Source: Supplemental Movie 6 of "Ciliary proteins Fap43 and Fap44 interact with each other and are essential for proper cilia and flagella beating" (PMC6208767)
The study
The authors examine two conserved WD-repeat proteins, Fap43p and Fap44p, in the ciliate Tetrahymena thermophila. They delete either gene, or genes for inner dynein arm heavy chains, and compare cilia and cell swimming with wild type.

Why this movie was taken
To record the cilia of a living cell in which part of FAP44 was deleted from the macronucleus (FAP44coDel). Cells were partly immobilized in 10% Ficoll on a poly-lysine-coated slide and filmed with a high-speed camera through a 63x oil lens. Single grayscale panel, no fluorescent marker, showing part of one cell and its edge. Recording rate was 200 frames/s (5 ms per frame if no frames were dropped); 100 frames. No printed clock or scale bar.

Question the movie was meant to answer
How do the individual cilia of this cell behave over time, and how do they compare with one another?

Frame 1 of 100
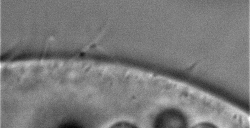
This is the ciliated cortex of a *Tetrahymena* cell, where basal bodies in lengthwise rows each anchor a cilium with a 9+2 axoneme. Outer-arm dyneins mainly supply power and speed, while inner arms shape the bend. Normally each cilium sweeps a fairly straight power stroke, then curls back close to the surface in a recovery stroke. Neighbours beat slightly out of phase, making metachronal waves that drive swimming. Other work places Fap43p and Fap44p in the tether linking the motor domains of the two-headed inner arm, I1 (dynein f), to the doublet. Deleting part of FAP44 therefore tests whether bending stays regular and coordinated when this dynein is poorly held or regulated.

At this instant the cilia stand at different angles: one near the crest extends obliquely as a long, nearly straight shaft, its neighbour is more upright, and one farther down the flank shows only a short segment. These could be different beat phases, stalled cilia, or cilia leaving the thin focal plane, so the short one need not be truncated and the gaps need not be bare cortex. The cell outline is smooth and the cytoplasm holds round bodies, probably food vacuoles. One frame cannot show who is beating.

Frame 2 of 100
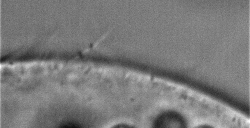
Neighbouring cilia are behaving differently within a single 5 ms step. The long oblique cilium near the crest keeps its nearly straight shaft and leans only slightly closer to the surface, while its upright neighbour is no longer distinct and the short segment farther down the flank is gone. The cell body also shifts slightly, but that drift is too small to account for these losses.

The two lost cilia have most likely swept out of the thin focal plane, powered by dynein-driven sliding of their doublets. This makes active beating likelier than stalling for them, although a small tilt of focus could contribute. A faint slanted streak beside the upright cilium's former place may be that cilium or another one, blurred. The oblique cilium could be moving slowly, pausing, or passing through a slow phase of its beat. One interval cannot separate ordinary phase differences from a FAP44-related loss of coordination.

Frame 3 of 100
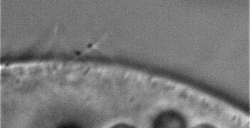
The cilia near the crest keep moving at unequal rates. The long oblique cilium again tilts only slightly toward the surface, and less of its outer shaft is visible. Its base shifts a little, partly with the drifting cell, but the loss of the tip suggests that the cilium itself is bending or leaving the focal plane. Two small steps in the same direction make a slow phase of the beat somewhat likelier than a complete stall.

Beside it, a steep distal segment has come into focus where there was only a faint slanted streak, with a blurred trace leading back toward the cortex. Dynein-driven bending has probably carried a shaft back into the plane, though it could be the earlier upright cilium or a neighbour. No distinct cilium returns on the flank.

Wild-type *Tetrahymena* cilia usually beat at tens of hertz, so these 10 ms cover only part of a cycle. Unequal speeds here could still be normal phase differences.

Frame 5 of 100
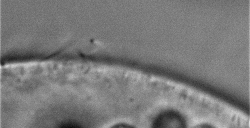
The two cilia near the crest are in different parts of the beat, and the oblique shaft now looks like more than one cilium. A dense point halfway along it, present since the first frame, stays almost in place and lifts only slightly, while the shaft beyond it shortens and is gone by 20 ms. A second dense point persists close to the cortex and is now drawn out into a short, backward-tilted piece. A downsweeping shaft has therefore probably been overlapping a neighbour whose sharp bend makes the upper point; one axoneme curving out of the focal plane is also possible. Either reading weakens the earlier idea of a stall, because the shaft has left.

The cilium beside it, probably the steep shaft seen earlier, becomes sharp down to its base and then leans roughly 15° lower in 5 ms. The base leads while the outer shaft stays more upright, consistent with a proximal bend and drag on the distal part. So dyneins still drive bending. Whether this is a power or recovery stroke, or abnormal in this mutant, needs full cycles.

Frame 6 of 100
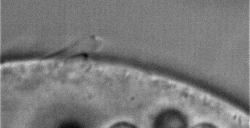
The cilia near the crest carry on bending, while the flank still shows no distinct cilium and shifts only with the cell. The cilium that had just swung down lies a few degrees lower at its base, a smaller step than the previous one, and its faint outer shaft stays steeper. This lag fits a proximal bend with viscous drag on the distal part. The sweep may be slowing as the base nears the cortex.

Beside it, a low streak now lies along the surface and runs downslope to the dense point that has kept its place near the cortex since the first frame. The streak begins upslope of that point, so two cilia probably overlap here: one now lying down at the end of its sweep, the other low and seen nearly end-on. In wild-type Tetrahymena, recovery carries the bent cilium back parallel to the cell surface (PMC9776847), which would turn part of the shaft toward the line of sight.

The upper dense point persists slightly farther out, now with a faint hook-like shaft below it. It is probably the outer bend of another cilium, but its base is not visible. Dyneins remain active, but no full cycle has been seen to judge the FAP44 defect.

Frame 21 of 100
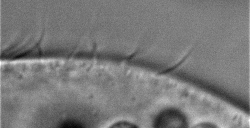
The cilia have passed through a low stage and risen again. About 15-20 ms after the last view, shafts near the crest lay against the cortex and appeared only as evenly spaced dense spots, probably low cilia seen nearly end-on. Long cilia then rose, including two on the flank that had looked bare, so the missing shafts were out of focus or lying down, not lost or truncated.

The flank and shoulder cilia are ordered in space. The flank-end cilium leans furthest, its upslope neighbour less, and the next one is almost upright. Over the last 25 ms, the middle one goes from nearly upright to a low base, the end one lowers more slowly, and the upslope one swings from leaning back to erect. This resembles a metachronal wave, but the order does not run through the crest: the next cilium upslope became upright about 15 ms before its downslope neighbour and already leans further. Coordination is therefore local at best.

Bases lead and outer shafts trail, extending the evidence for proximal bending against drag, which Ficoll increases. The flank-end cilium needs about 50 ms from an upright base to this low curve. That is slow compared with wild type, where a whole beat takes about 24 ms (PMC9776847), but viscosity could contribute as much as poorly regulated I1 dynein.

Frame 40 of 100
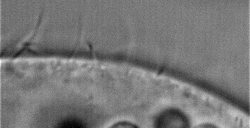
The cilia are returning to nearly the arrangement they had 95 ms ago, after another low stage in which only dense spots showed along the crest. Single cilia can now be timed over a whole beat. The flank-end base is upright again about 130 ms after it last was. A crest cilium repeats in about 110 ms and the shoulder cilium between them in about 135 ms. Beating therefore recurs at roughly 7-9 Hz with FAP44 disrupted, far below the wild-type rate of about 42 Hz in other work (PMC9776847), although that recording may have used a different medium.

Upslope of the crest, one cilium's base tilts from upright to about 45° downslope in 25 ms. Its neighbour, first curled low along the cortex, lifts while still leaning back. The shoulder cilium first lifted with a sharp bend near its end, then leaned back, and is now erect. The low curl probably belongs to recovery, and the erect downslope sweep probably begins the power stroke.

The repeat is not exact because neighbours take different times. The shoulder cilium stood upright before the crest cilium in the previous beat; now they stand together. The flank-end cilium shows only a basal stub, as it did at the same stage of its last beat, so the rest of its shaft is probably out of focus. The phase order is thus shifting, not locked.

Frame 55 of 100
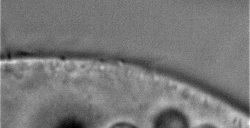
Most visible cilia are now pressed along the cortex, as if finishing their downslope sweep and entering recovery. Over the last 25 ms, two neighbours near the shoulder of the cell lay down in turn: each base was already flat while its distal part still curved outward, and then the bend ran out toward the tip. Dynein-driven sliding is probably being passed along the axoneme from base to tip, so bend propagation survives FAP44 disruption.

The upslope cilium flattened about 10-15 ms before its neighbour, the reverse of their order one beat earlier, when the downslope one lay down first. The reason is timing: the upslope cilium took roughly 120 ms from one flattening to the next, the downslope one roughly 150 ms. Neighbours are beating at different rates, so the phase between them slips and no fixed wave direction holds. Weak coupling or uneven dynein regulation could cause this.

Far upslope, a basal segment emerges and swings upright in about 10 ms, probably starting its next stroke, while its outer shaft stays out of focus. Bare-looking cortex here again means low or out-of-plane cilia, not lost ones. Without wild type under the same conditions, I cannot call the flattening itself abnormal.

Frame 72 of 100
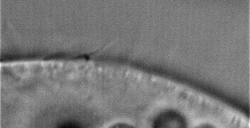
The cilia are still beating 85 ms later, so the widespread flattening was a passing stage and not a collapse. The clearest recovery so far was at the shoulder. A dense bend lifted off the cortex and moved outward to the tip within about 20 ms, leaving a straight shaft leaning back behind it, and the shaft then came erect. Dynein-driven sliding has probably unrolled this axoneme from base to tip. On the flank another cilium swept over, and both shafts have since faded from the focal plane.

One crest cilium lowers its base from roughly 50° to under 20° over 25 ms, in shrinking steps, probably because drag rises near the cortex. Its low shaft now meets a dense spot, with a straight piece rising beyond. The spot is not a bend running along that shaft: it has stayed close to the cortex for at least 60 ms, drifting slowly upslope and then back. It is more likely a neighbouring cilium lying low and seen nearly end-on, while the rising piece is probably the crest cilium's tip passing over it.

Farther upslope, a backward-leaning shaft rises, probably starting its next stroke. The beats remain unequal: about 105 ms for the flank-end cilium, about 115-120 ms for the crest one and about 135-140 ms for the shoulder one. Ficoll could slow all of them, but it does not obviously explain why neighbours differ.

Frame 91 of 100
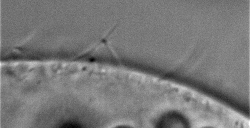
Stroke and recovery are still alternating, so beating persists with FAP44 disrupted. Over the last 25 ms, a crest cilium sweeps from upright to roughly 35-40° downslope. Meanwhile its neighbour at the shoulder rises while leaning back. A dense bend moves outward from near its base, leaving a straight proximal shaft behind it, just as in its previous recovery. Dynein-driven sliding is probably unrolling this axoneme from base to tip. The two shafts now cross at that bend, so which one owns the outermost piece is uncertain.

Between these two bases sits the dense spot seen earlier. It has stayed close to the cortex for about 175 ms, swinging slowly back and forth along the surface. In the first two beats the cilium here rose to a short erect shaft, but I see no such rise now. It probably still bends, with a reduced or out-of-plane sweep, so it is not simply stalled.

Farther upslope, another cilium flattens within about 10 ms, while two faint flank shafts tilt downslope together. The crest cilium has now stood upright about every 115 ms, near 9 Hz. The shoulder cilium has begun to lift about every 137 ms, near 7 Hz. Neighbours share the same movement but not the same tempo, which may reflect altered I1 dynein, Ficoll drag, uneven height above the slide, or a mixture.

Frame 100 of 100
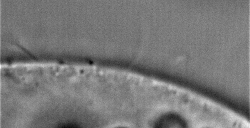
The crest cilium finishes its downstroke while its shoulder neighbour completes recovery and swings toward the next stroke. The crest shaft goes from about 35° to a flat base within 20 ms, its distal part still curved outward, then fades along the cortex. A new dense spot appears near its base and shifts slightly upslope, perhaps this axoneme seen end-on as it curls sideways into recovery. The older spot downslope of it remains low, with no shaft rising from it.

The shoulder cilium has lost its sharp bend by 20 ms, supporting base-to-tip unrolling. Its back-leaning tip then comes over a nearly erect base and the shaft blurs. Farther upslope, another cilium's distal bend straightens within about 5 ms, and a different back-leaning shaft then rises to about 35°. Faint flank traces are too defocused to assign.

From upright to flat, the crest downstroke took about 45 ms, which fits its full beat of roughly 115 ms. The shoulder cilium comes upright about 60 ms after the crest cilium did; at the start of the record it came upright about 25 ms before it. Individual cilia thus still bend through complete, slow beats without intact FAP44, but neighbours have slipped by most of a beat. Whether slowness and slipping come from the mutation or from the viscous, immobilized preparation needs wild type filmed the same way.

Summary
In *Tetrahymena*, axonemal dyneins slide doublet microtubules to bend each cilium, and neighbours beating at offset phases propel the cell. In this cell, probably lacking part of *FAP44*, the cilia keep bending throughout about 495 ms and complete about four slow beats.

Cilia near the crest lie low at about 40 ms, showing only dense spots, and long shafts then stand along crest and flank by 100 ms, so apparent gaps came from cilia lying low or out of focus. A similar arrangement returns at 195 ms, most cilia are flat again at 270 ms, and lifting and flattening continue to the end. In each beat a cilium sweeps downslope with its base leading, lies down, and then lifts as a sharp bend moves out to its tip, clearest at the shoulder near 295-325 ms and 430-470 ms.

The downsweep is probably the power stroke and the low, unrolling phase probably recovery. The cell shifts by only a small fraction of a cilium's length, so its motion cannot account for the sweeps.

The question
The movie answers this largely for a few cilia. A crest cilium stands upright near frames 18, 40, 63 and 86, about every 115 ms (near 9 Hz). The flank-end cilium repeats in roughly 105-130 ms. The shoulder cilium between them lifts near frames 33, 60 and 88, about every 137 ms (near 7 Hz). Each timing has an error of one or two frames.

Neighbours therefore make similar movements at different tempos. The shoulder cilium comes upright about 25 ms before the crest cilium in the first beat, together with it in the second, and about 60 ms after it in the last. Local order exists at any moment, but the phase slips. One cilium between them rises in the first two beats and then stays low from about frame 56, with its dense spot still swinging along the surface; its sweep is reduced or out of plane.

Wild-type cilia beat at about 42 Hz in other work (PMC9776847), and loss of Fap43p or Fap44p is reported to alter waveform and reduce amplitude (PMC6678824). Slow beating and slipping may fit the mutation, but Ficoll and immobilization could slow cilia too. Nothing can be assigned to *FAP44* loss without wild type filmed in the same way.

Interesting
1. Neighbours differ in beat period by about a fifth. Hydrodynamic coupling may be too weak to lock them, or I1 dynein may be regulated unevenly among cilia. Other recordings of the same kind from this study, whose genotypes I could not confirm, include one in which several cilia repeat together every 17-18 frames, so slipping is not inevitable in this preparation. Confidence is moderate for unequal periods, low for the cause. Measure phase along one row over many beats in wild type, mutant and rescued cells.

2. Dense spots near the cortex recur when cilia are low. They probably mark cilia seen nearly end-on, as expected if recovery runs parallel to the surface. One spot persists for over 200 ms with no shaft rising, which could mean a failed lift or a tilted beat plane. Confidence is moderate for the end-on reading, low for a mutant effect. Fast three-dimensional imaging would separate these.

3. The cell edge also shakes rigidly. The shake has sharp components at 82 and 50 Hz as sampled, and the same two frequencies dominate or recur in four other recordings from the study, so it is vibration of the instrument and not ciliary rocking. Confidence is high. It does not conflict with beating below 10 Hz.

